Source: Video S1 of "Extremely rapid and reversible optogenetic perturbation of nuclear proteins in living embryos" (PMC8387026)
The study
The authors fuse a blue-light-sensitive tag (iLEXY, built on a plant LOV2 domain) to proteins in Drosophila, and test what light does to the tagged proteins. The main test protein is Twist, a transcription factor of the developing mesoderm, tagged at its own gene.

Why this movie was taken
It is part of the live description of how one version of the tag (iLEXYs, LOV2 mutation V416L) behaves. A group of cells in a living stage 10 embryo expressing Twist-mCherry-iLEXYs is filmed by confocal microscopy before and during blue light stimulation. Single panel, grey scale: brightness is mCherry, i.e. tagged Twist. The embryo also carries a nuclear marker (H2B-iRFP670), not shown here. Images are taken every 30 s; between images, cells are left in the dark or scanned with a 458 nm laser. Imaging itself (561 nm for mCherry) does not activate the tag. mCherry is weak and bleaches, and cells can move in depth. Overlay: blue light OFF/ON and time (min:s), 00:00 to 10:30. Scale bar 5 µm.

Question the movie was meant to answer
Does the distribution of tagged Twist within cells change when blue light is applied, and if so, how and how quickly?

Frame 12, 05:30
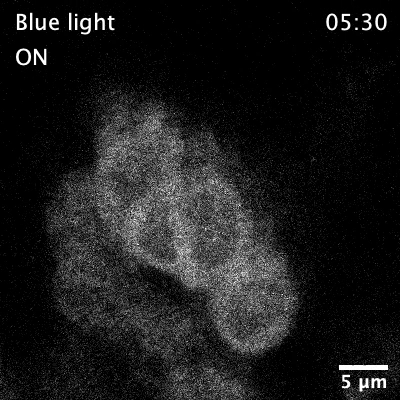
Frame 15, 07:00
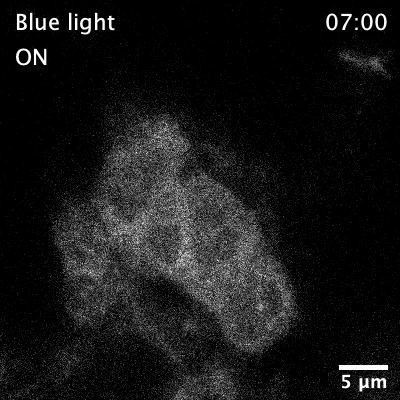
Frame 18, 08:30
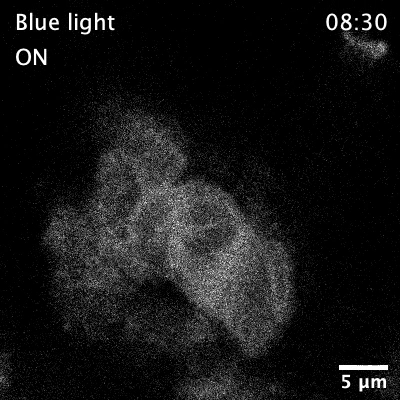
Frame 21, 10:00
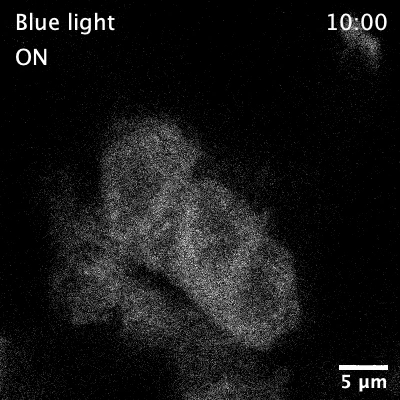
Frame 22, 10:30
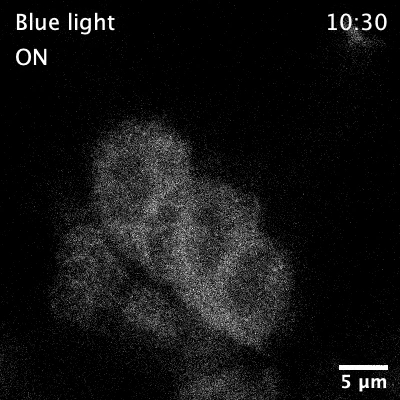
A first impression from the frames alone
A nucleus crossed by a recurring Twist-bright partition. Seen: under blue light this dim nucleus is repeatedly divided. It has two dim zones with brighter flecks between them at 05:30 and 06:00, two patches at 07:00 and 07:30, and a thin tilted band from 08:00 to 09:30. At 06:30 it looks more like one oval with a brighter spot inside. The probable same nucleus was waisted at 00:00, before blue light. The feature may therefore be older than the notes propose and not caused by light. Inference: a cytoplasm-filled envelope fold, a lobed nucleus, or two overlapping nuclei would fit, because emptying Twist from the nucleus makes any cytoplasm-filled groove visible. Twist left on a chromatin band, including a metaphase plate inside a spindle region that excludes cytoplasm, is also possible. The early appearance of the split and the absence of later chromosome separation make the mitotic reading weaker.

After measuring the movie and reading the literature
Bright line crosses one emptied nucleus, probably a fold
After blue light empties Twist from the nuclei of a few fly embryo cells, one nucleus shows a thin bright line for four images (08:00 to 09:30), which may be cytoplasm in a fold of the nuclear surface, though no DNA or membrane image is available to check.

The deciding test cannot be run: the histone channel of this movie is not published, so what follows cannot establish a fold. Blue light drives tagged Twist out of the nuclei, leaving dim holes in bright cytoplasm. The first reader saw one hole repeatedly divided by a bright partition.

A steady line is there in 1 of 4 nuclei, in four consecutive images from 08:00 to 09:30. It is about 0.5 µm wide, and its angle stays within about 20 degrees, also when the hand-placed outline is shifted. Its z is 5.8-7.0, far above shuffled pixels (at most 3.7). A harder control lowered my confidence. The same search in 212 patches of cytoplasm gave a 95th percentile of 5.6 and a maximum of 7.2. One frame alone would therefore prove little; agreement over four frames is the evidence.

The partition is not shown to recur from 05:30. Signals between 05:30 and 07:30 lie within the range of ordinary cytoplasm and point in different directions. Nor does it repeat in neighbours: none of the three others has a steady line, and isolated streaks, 4 of 33 nucleus-frames, are little above the 2 expected. My earlier claim of repetition is withdrawn. The second movie cannot test it.

A groove filled with cytoplasm is still the simplest reading. The line is brighter than the emptied nucleus, approaches cytoplasm in brightness, and joins it at one end, although the joined side changes between frames. The paper's Fig. 2F shows this moment with one dashed outline around both halves. Histone was used to locate nuclei, so this suggests, without proving, a single nucleus. It argues against touching nuclei and against a metaphase plate, and no separation follows. Cytoplasm above or below the nucleus, and Twist left on chromatin, remain open.

An origin before light is not supported. The waist appears only at 00:00, and no slit crosses the bright nucleus in any of five dark images, although slits added at about half depth were found in all five. Planes may differ, and some pixels are saturated. Whether light caused anything is untested.

The line is printed in Fig. 2F without comment. Nuclear folds are well known; the nearest papers opened are a review and a study of fly neurons. If this is a fold, what is new is one example in live fly mesoderm, made visible by emptying the nucleus. Histone would settle it: a gap means fold, a ridge means chromatin.

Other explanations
1. Two lobes or nuclei in contact, or cytoplasm above or below the nucleus in the optical section: about 22%. For: cells move in depth, early patches change; cytoplasm is streaky. Against: one outline in Fig. 2F, steady angle. No z-stack, so not excluded.
2. Twist left on chromatin or an intranuclear body: about 12%. For: authors name residual chromatin binding as something to assess. Against: line joins cytoplasm; fixed nuclei after 60 min LED look dark, but that is much longer exposure.
3. Metaphase plate: about 3%. Against: no separation by 10:30, one wide outline, mitotic cells excluded from analysis.
4. Noise, texture or raster artefact: about 8% for frames 17-20 (single-frame z is within the cytoplasm range, but four frames agree); likely for frames 12-16. A scan artefact is disfavoured by the 20 deg tilt in frame 18 and confinement to the nucleus.
5. Light as cause of a fold: untested; before light the cytoplasm is dim, and other planes were not imaged.

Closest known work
Nearest opened: PMC9243388 (passages), a review of nuclear folds and nucleoplasmic reticulum, with surface clefts and invaginations confirmed in live cells. Same: proposed structure. Differs: mostly mammalian cells, not fly mesoderm.
PMC6351838 (passages): cytoplasm-filled invaginations in fly brain neurons with tau. Differs: fixed, adult, disease.
PMC4748110 (opened by keyword): original LEXY; no mention of nuclear invaginations or folds apart from a reference title on the envelope. Figures not seen.
PMC11574349 (opened by keyword): Dorsal export in embryos; no match for invagination, envelope or nuclear shape. Figures not seen.
Left as new, if a fold: one example in live embryonic fly mesoderm, seen because the nucleus was emptied of Twist.

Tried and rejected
Recurring partition from 05:30: angles disagree and z is within cytoplasm range. Streaks in neighbouring nuclei as repetition, held in my first report: withdrawn, 4 of 33 nucleus-frames against about 2 expected. Slit before light: none found, with working positive control. Video S2 as replicate: unusable. Metaphase plate: no separation, wide outline. Raster artefact: disfavoured.

